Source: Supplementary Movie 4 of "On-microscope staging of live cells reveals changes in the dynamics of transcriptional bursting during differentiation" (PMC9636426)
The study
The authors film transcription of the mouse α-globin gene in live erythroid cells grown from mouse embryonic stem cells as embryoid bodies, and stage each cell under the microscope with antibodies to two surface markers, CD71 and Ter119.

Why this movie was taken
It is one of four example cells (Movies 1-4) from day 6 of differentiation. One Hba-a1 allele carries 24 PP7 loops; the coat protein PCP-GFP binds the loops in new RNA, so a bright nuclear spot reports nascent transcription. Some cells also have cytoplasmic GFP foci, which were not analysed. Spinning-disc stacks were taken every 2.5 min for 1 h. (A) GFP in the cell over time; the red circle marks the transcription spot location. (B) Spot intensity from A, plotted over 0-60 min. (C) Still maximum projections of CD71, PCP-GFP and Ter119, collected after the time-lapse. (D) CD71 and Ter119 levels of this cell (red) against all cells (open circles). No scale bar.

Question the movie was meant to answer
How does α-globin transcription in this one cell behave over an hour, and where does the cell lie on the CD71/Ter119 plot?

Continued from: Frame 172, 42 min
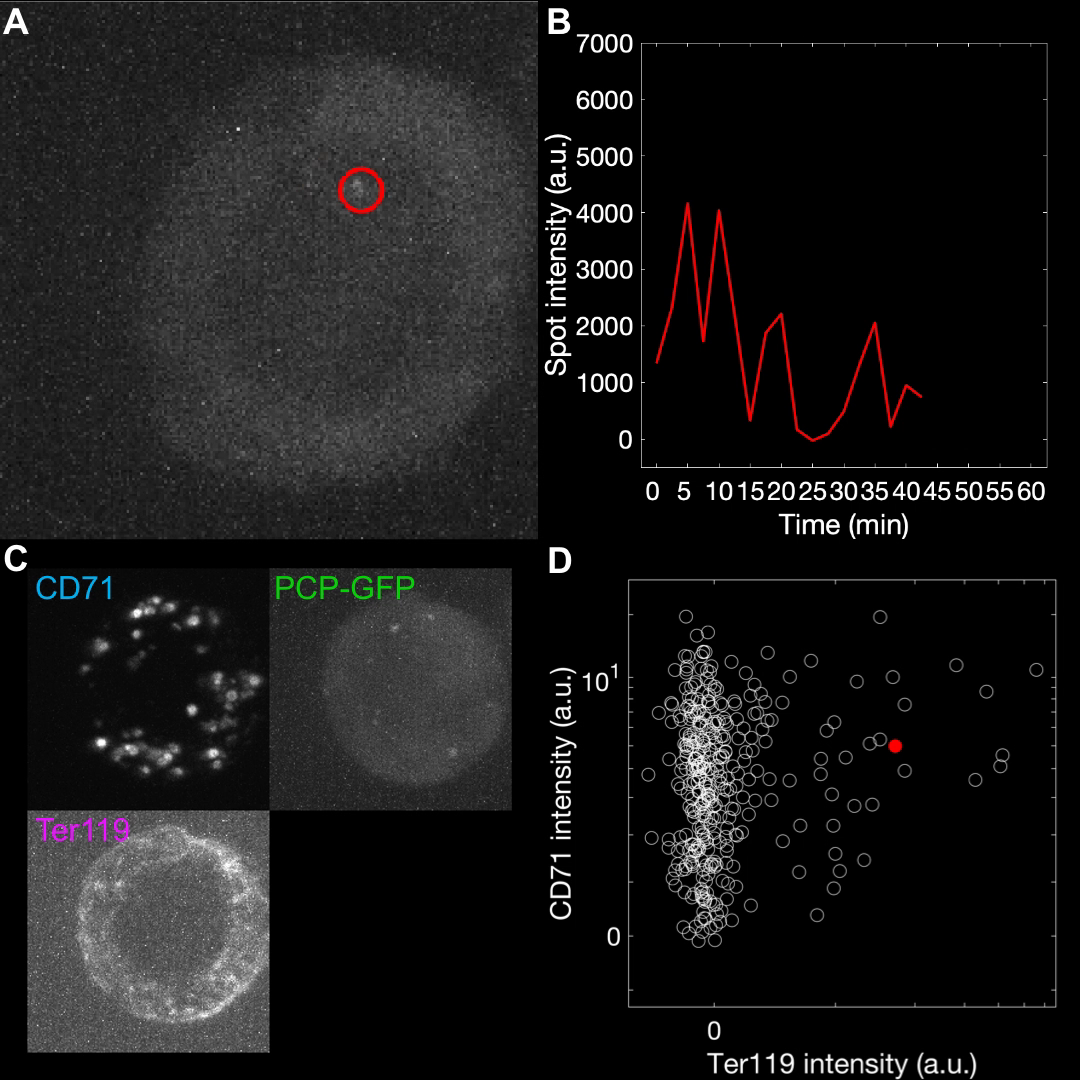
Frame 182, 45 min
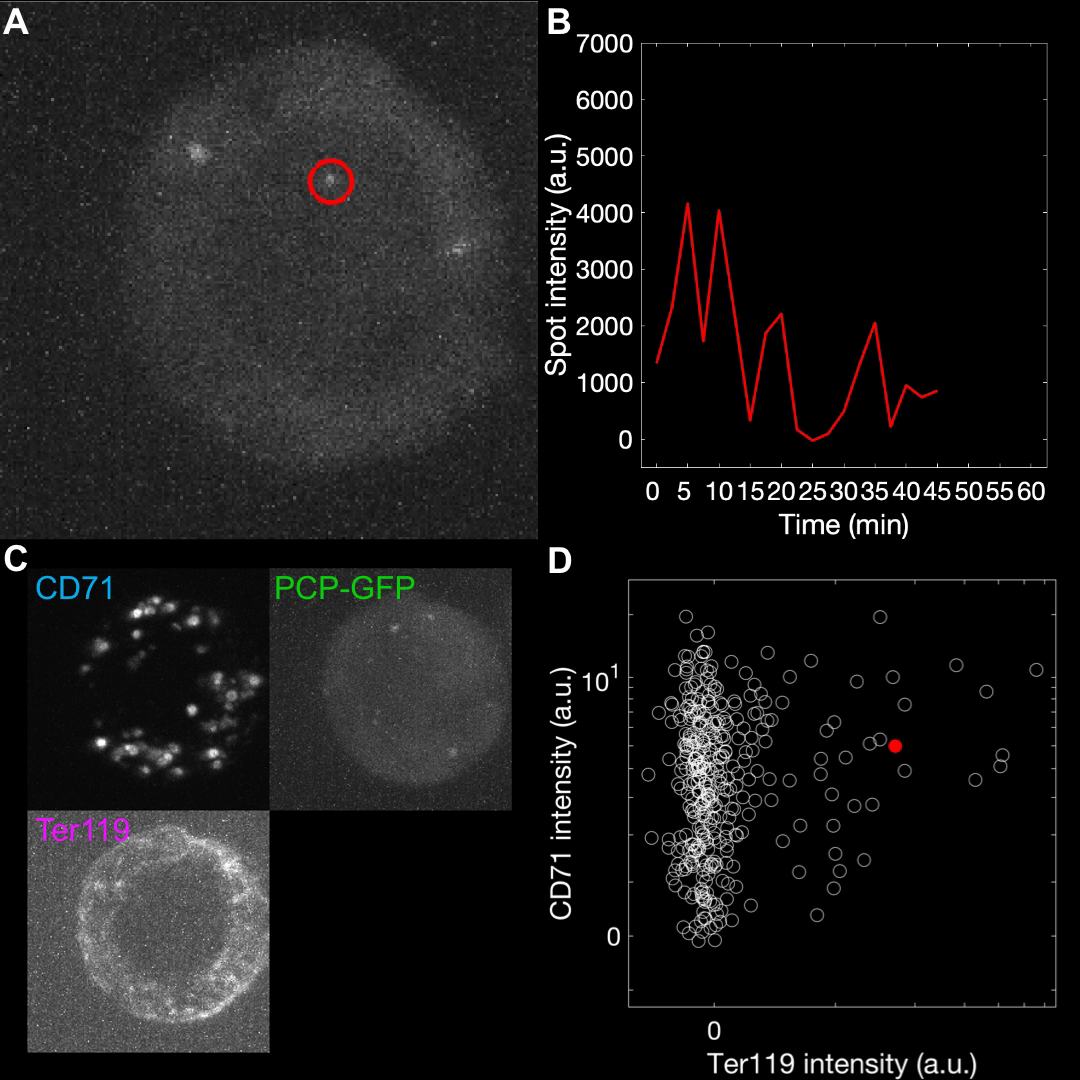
The allele is holding at a weak level of transcription, with new α-globin RNA roughly replacing what leaves. The PCP-GFP spot reads about 860 units after 950 and 760, differences small enough to be noise, and it is again compact, so the 42 min dip was not the start of a shutdown. Earlier bursts cleared within about 2.5 min, so 5 min near this level probably means that a few polymerases keep initiating. That makes a lingering tail of the 35 min burst less likely. A few RNAs held at the gene after completion could look the same, and swings between samples would be missed. Unlike the earlier bursts, this activity has no sharp crest so far.

Two bright foci stand out in the PCP-GFP-rich rim, on either side of the nucleus. One lies about where the 40 min focus lay and is probably the same structure back in view, which supports a focus shift at 42 min. They lie outside the nucleus and are probably cytoplasmic, so they do not report this gene's output.

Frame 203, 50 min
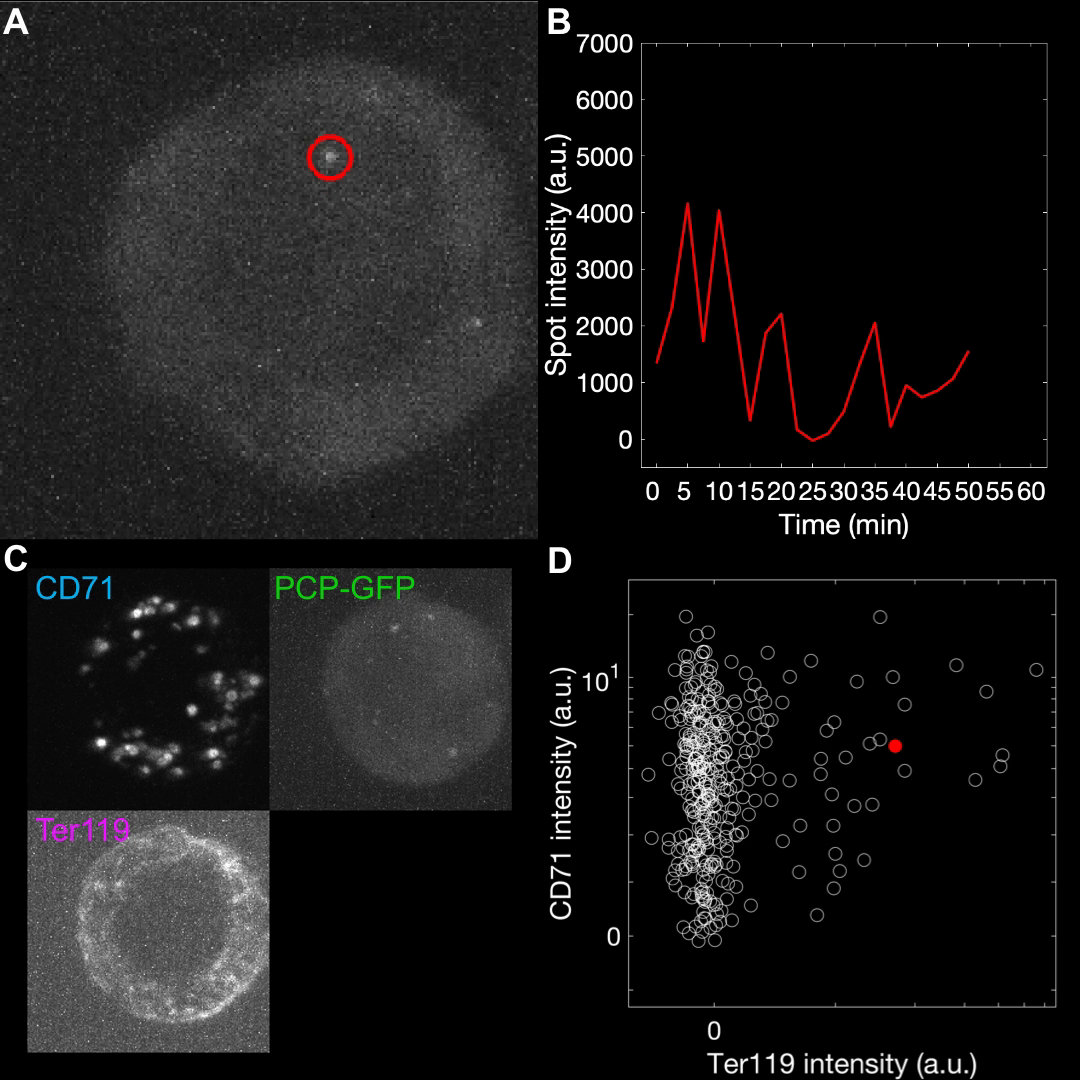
The allele has moved from weak, steady transcription into a build-up, with α-globin initiation probably becoming more frequent. The PCP-GFP spot rises from about 860 to 1,080 to 1,560 units and stands out more clearly in the nucleus. The first step alone could be noise, but the larger second one makes a real rise likely. The balance I described at 45 min now looks more like the slow opening of a burst, or low activity that fed into one.

The spot has stayed well above the near-zero lows for 10 min, several times the roughly 2.5 min in which RNA has cleared before, so the promoter has probably fired repeatedly. Slower RNA release could contribute. The signal is still below the 20 and 35 min crests.

The cytoplasmic foci behave independently: the brighter one at 45 min persists at 48 min but is gone by 50 min, while the nuclear spot strengthens. The cell has broadened and the locus has shifted slightly, without an evident link to the rise.

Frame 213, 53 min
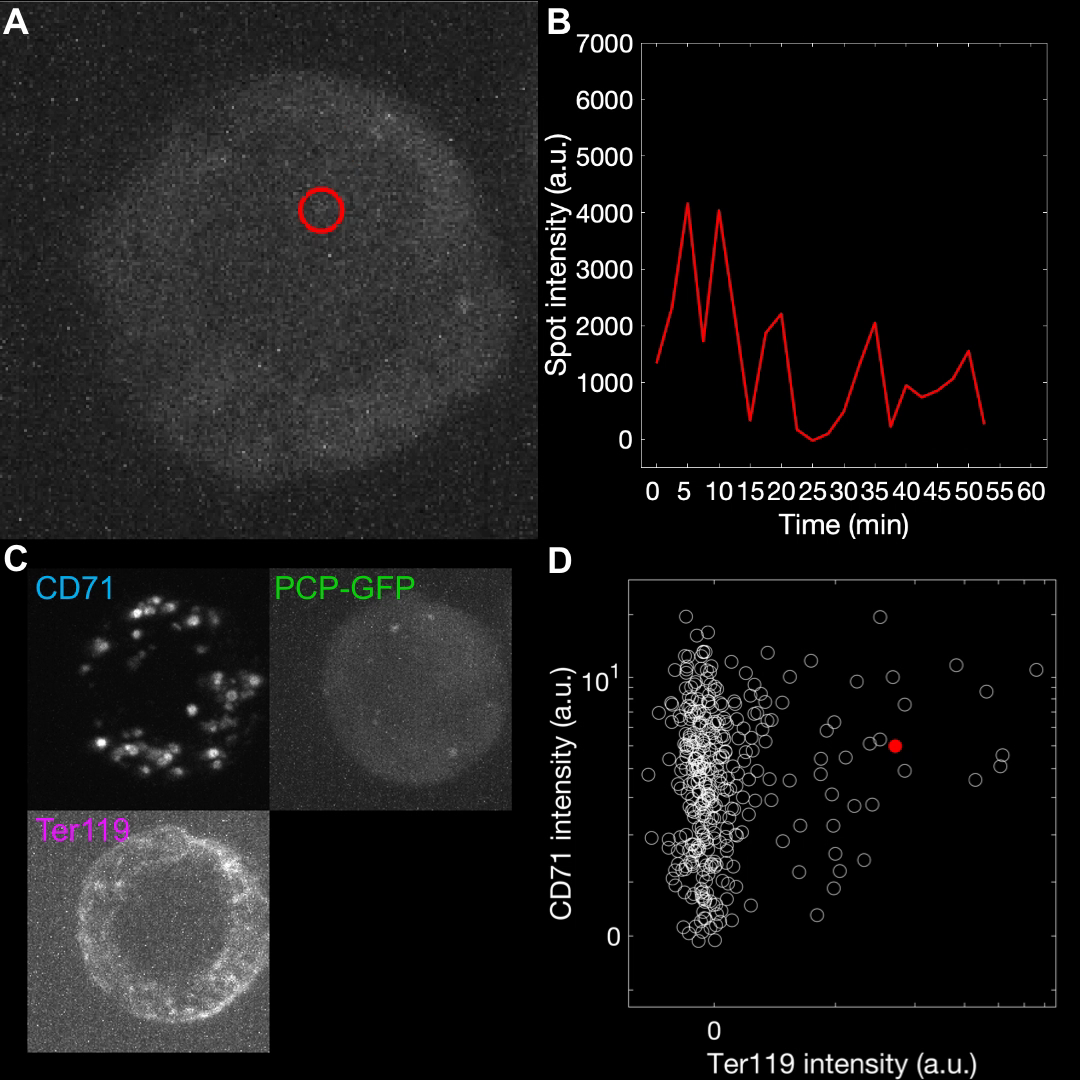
The allele has emptied again: the slow build-up seen at 50 min ended there, and α-globin initiation has probably stopped. The PCP-GFP spot falls from about 1,560 to 270 units in one step, leaving nothing that stands clear of the nuclear haze. Its RNA was therefore probably finished and released within about 2.5 min, as after 20 and 35 min. Rapid clearing has now followed three crests. Slow loading is not a rule, because the burst before the 20 min crest gained most of its signal in one step.

Crests have fallen from about 4,000 to 2,200, 2,050 and now 1,560 units. The diffuse PCP-GFP is about as bright as at the start, which argues against bleaching. Fewer polymerases per burst could explain the decline, but so could chance, and one cell cannot decide.

This low is less certain than some earlier ones. The marked locus lies further inside the nucleus, more than the cell's own shift explains, so it may be misplaced. Defocus is not clearly the cause: one probable cytoplasmic focus has dimmed slightly while another has become clearer.

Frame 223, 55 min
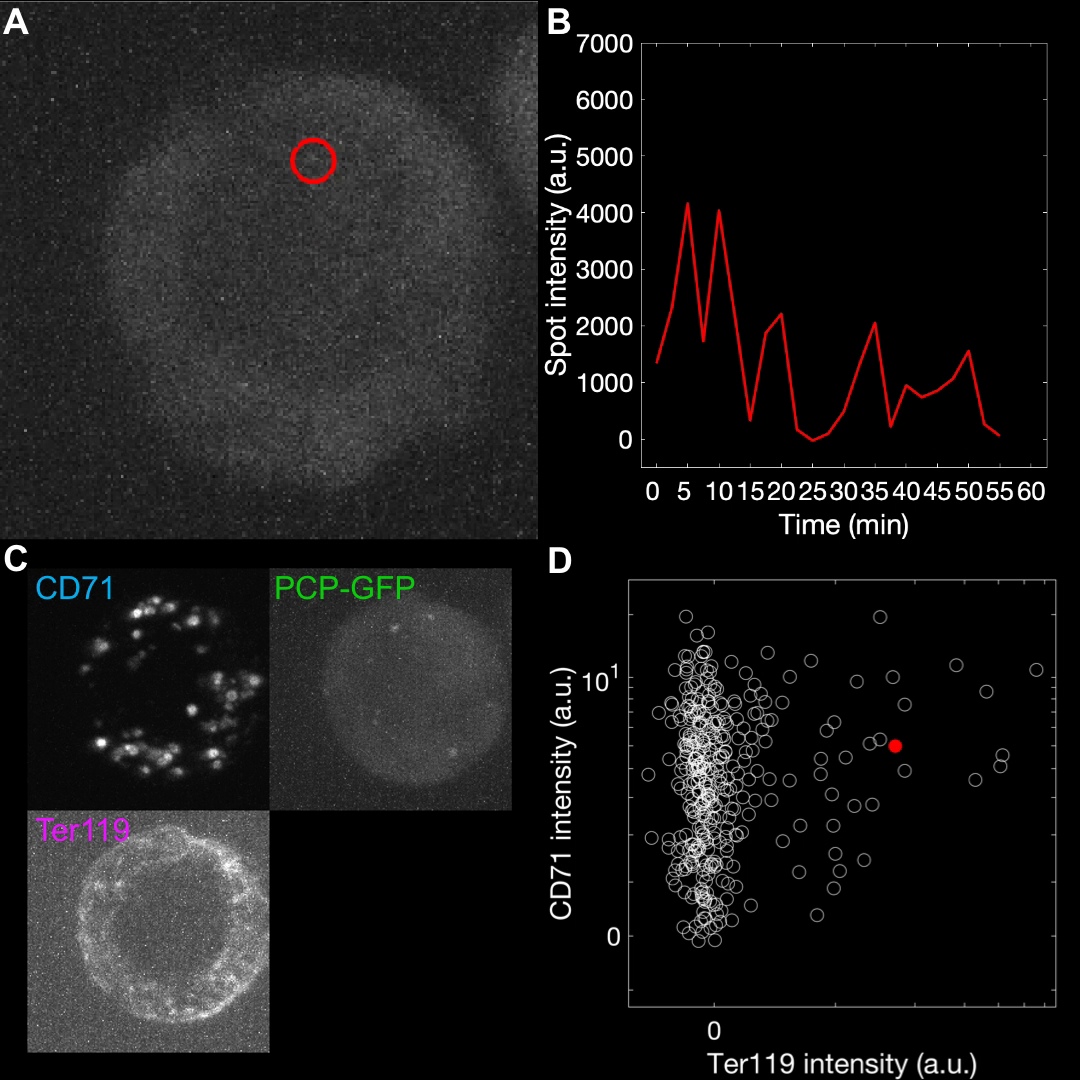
The allele has stayed silent for a second sample, so α-globin initiation probably did stop after 50 min and has not resumed. PCP-GFP at the tracked locus slips from about 270 to 70 units, with no distinct spot in the nucleus. That small decline may be the last RNA leaving or only noise. With two successive lows, the gap is already longer than the single-sample pauses at 15 and 37 min and begins to resemble the silence from 22 to 28 min, although a brief firing between samples would be missed.

The marked position has moved back toward the nuclear edge, yet still reads near zero, which makes misplacement at 53 min a less likely explanation for the loss. With no spot to follow, both positions are probably estimates. The diffuse PCP-GFP persists, so reporter remains available. The probable cytoplasmic focus near the margin has also disappeared, so poor focus could still hide a weak spot.

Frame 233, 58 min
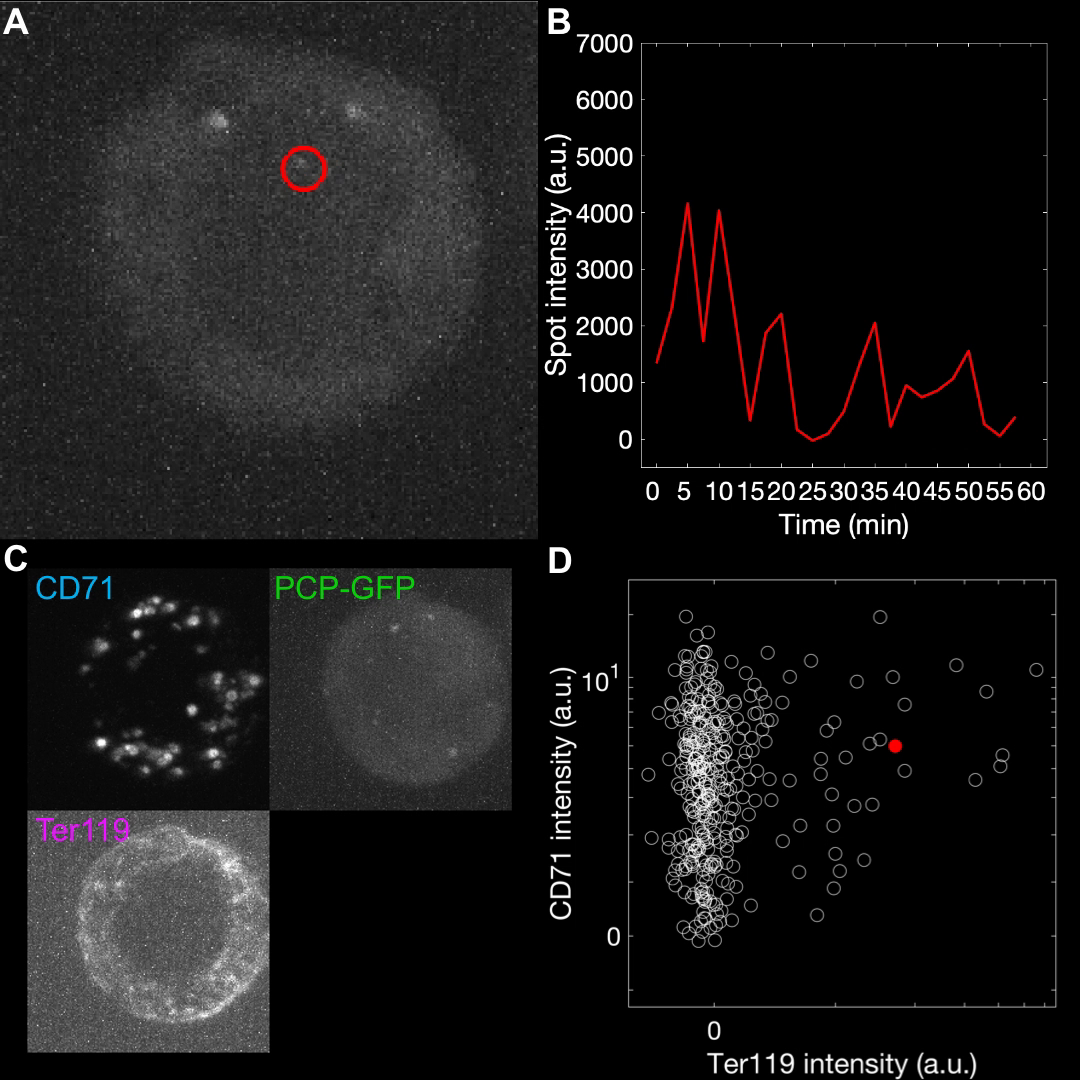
The allele may be starting to transcribe again, but the evidence is weak. PCP-GFP at the tracked locus rises from about 70 to 390 units, and a faint speck is now visible in the nucleus, off-centre in the marked area. A few polymerases could have initiated, much as at 30 min, when about 490 units preceded a burst. Yet I read a similar 340 units at 15 min as nearly empty, so one sample cannot separate a restart from background or an isolated firing.

Two brighter foci have also appeared in the PCP-GFP-rich rim beside the nucleus, probably cytoplasmic. Because they return together with the nuclear speck while the cell shifts, better focus could explain part of the rise, making the 55 min silence slightly less secure.

Over the hour, the allele has alternated between minutes of activity and near-silence, with its strongest bursts early, in a cell whose surface markers suggest advanced maturation.

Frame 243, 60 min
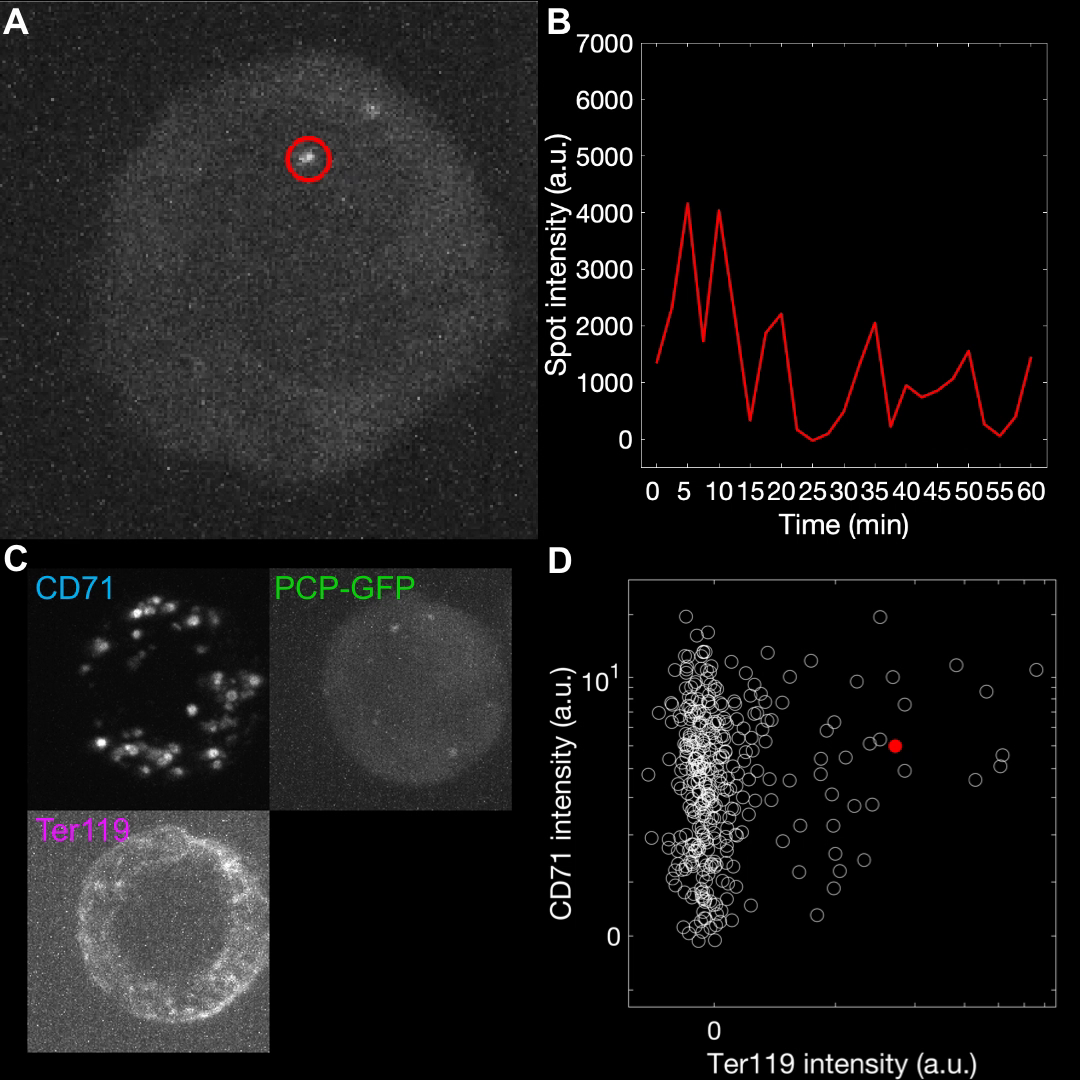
The allele has restarted, so the faint speck at 58 min was probably the beginning of a new burst. PCP-GFP at the locus climbs from about 390 to 1,440 units as a compact nuclear spot, which probably means several polymerases have initiated within the last few minutes. Better focus, which I raised at 58 min, now looks a poor explanation: one probable cytoplasmic focus has vanished and the other is no brighter, while the nuclear spot strengthens. The two lows at 53 and 55 min were therefore a short, reversible silence.

Filming stops during the rise, so this burst's crest is unknown and cannot be added to the declining series.

Over the hour, this Ter119-positive, CD71-positive cell never switched α-globin off for long. Its promoter probably moved repeatedly between active and inactive states, giving irregular bursts of minutes. The strongest came early, but one cell cannot tie that to maturation.

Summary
This erythroid cell transcribes its tagged α-globin allele in irregular bursts. RNA polymerase II copies Hba-a1, PCP-GFP binds the PP7 loops in each new RNA, and the nuclear spot brightens as transcripts accumulate at the gene and dims as they leave. The strongest activity came early, with peaks of about 4,150 units at 5 min and 4,030 at 10 min, separated by a partial dip. The spot was almost gone at 15 min, returned to about 2,200 at 20 min, and then stayed near zero from 22 to 28 min. A new burst built to about 2,050 at 35 min and cleared by 37 min. Weak activity from 40 min grew to about 1,560 at 50 min, ended in near-silence at 53–55 min, and was followed by another rise to about 1,440 at 60 min. The promoter probably moves between active and inactive states, although the unequal bursts would also fit an initiation rate that drifts over many levels, as proposed for an actin gene in Dictyostelium (PMC4850746). The repeated recovery of the spot and the steady diffuse PCP-GFP argue against loss of reporter as the cause of the silences.

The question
Over the hour, α-globin transcription in this cell is discontinuous: active periods of roughly 5–15 min alternate with near-silences that never reach 10 min. The frames at 5, 10, 20, 35 and 50 min show the crests, those at 15, 22–28, 37 and 53–55 min the lows, and 60 min a burst cut off by the end of filming. The cell lies at high Ter119, with only about eight plotted cells higher, and mid-range CD71. The movie answers the position clearly and the fluctuation clearly. It answers burst number and duration only partly, because 2.5 min sampling can merge or miss events and faint spots are hard to track.

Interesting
1. The spot loses about 80–90% of its signal in one 2.5 min step after 20, 35 and 50 min. If RNAs leave independently, this implies a mean stay of roughly 1–1.5 min or less, somewhat shorter than the 3′-end dwell of about 2 min, on top of elongation, measured for a human β-globin reporter (PMC4210818). RNAs released together would also fit. Slow rise with fast fall is not a reliable rule: some bursts rise in one step, and the asymmetry is within chance here and absent in the three other example cells. I am fairly confident of the fast clearing and unsure of its cause. Faster imaging with separate 5′ and 3′ loop labels would test it.

2. Completed crests decline from about 4,150 to 1,560 units. Bleaching is an unlikely cause, because the diffuse PCP-GFP shows no decline over the hour, unless the images had already been corrected, and two of the other example cells have strong peaks at 30 and 43 min. Polymerase loading may be falling, but chance could produce the same trend. My confidence is low. Longer recordings of many cells, aligned by Ter119, would test it.

3. CD71 appears mainly in puncta around the nucleus, as in the other three example cells, whereas Ter119 also outlines the membrane. Receptor and antibody were probably internalised together, so the CD71 value may partly reflect uptake as well as surface level. I am fairly confident of the distribution and less sure of its effect on staging. Staining in the cold, or stripping surface antibody with acid, would separate the two pools.

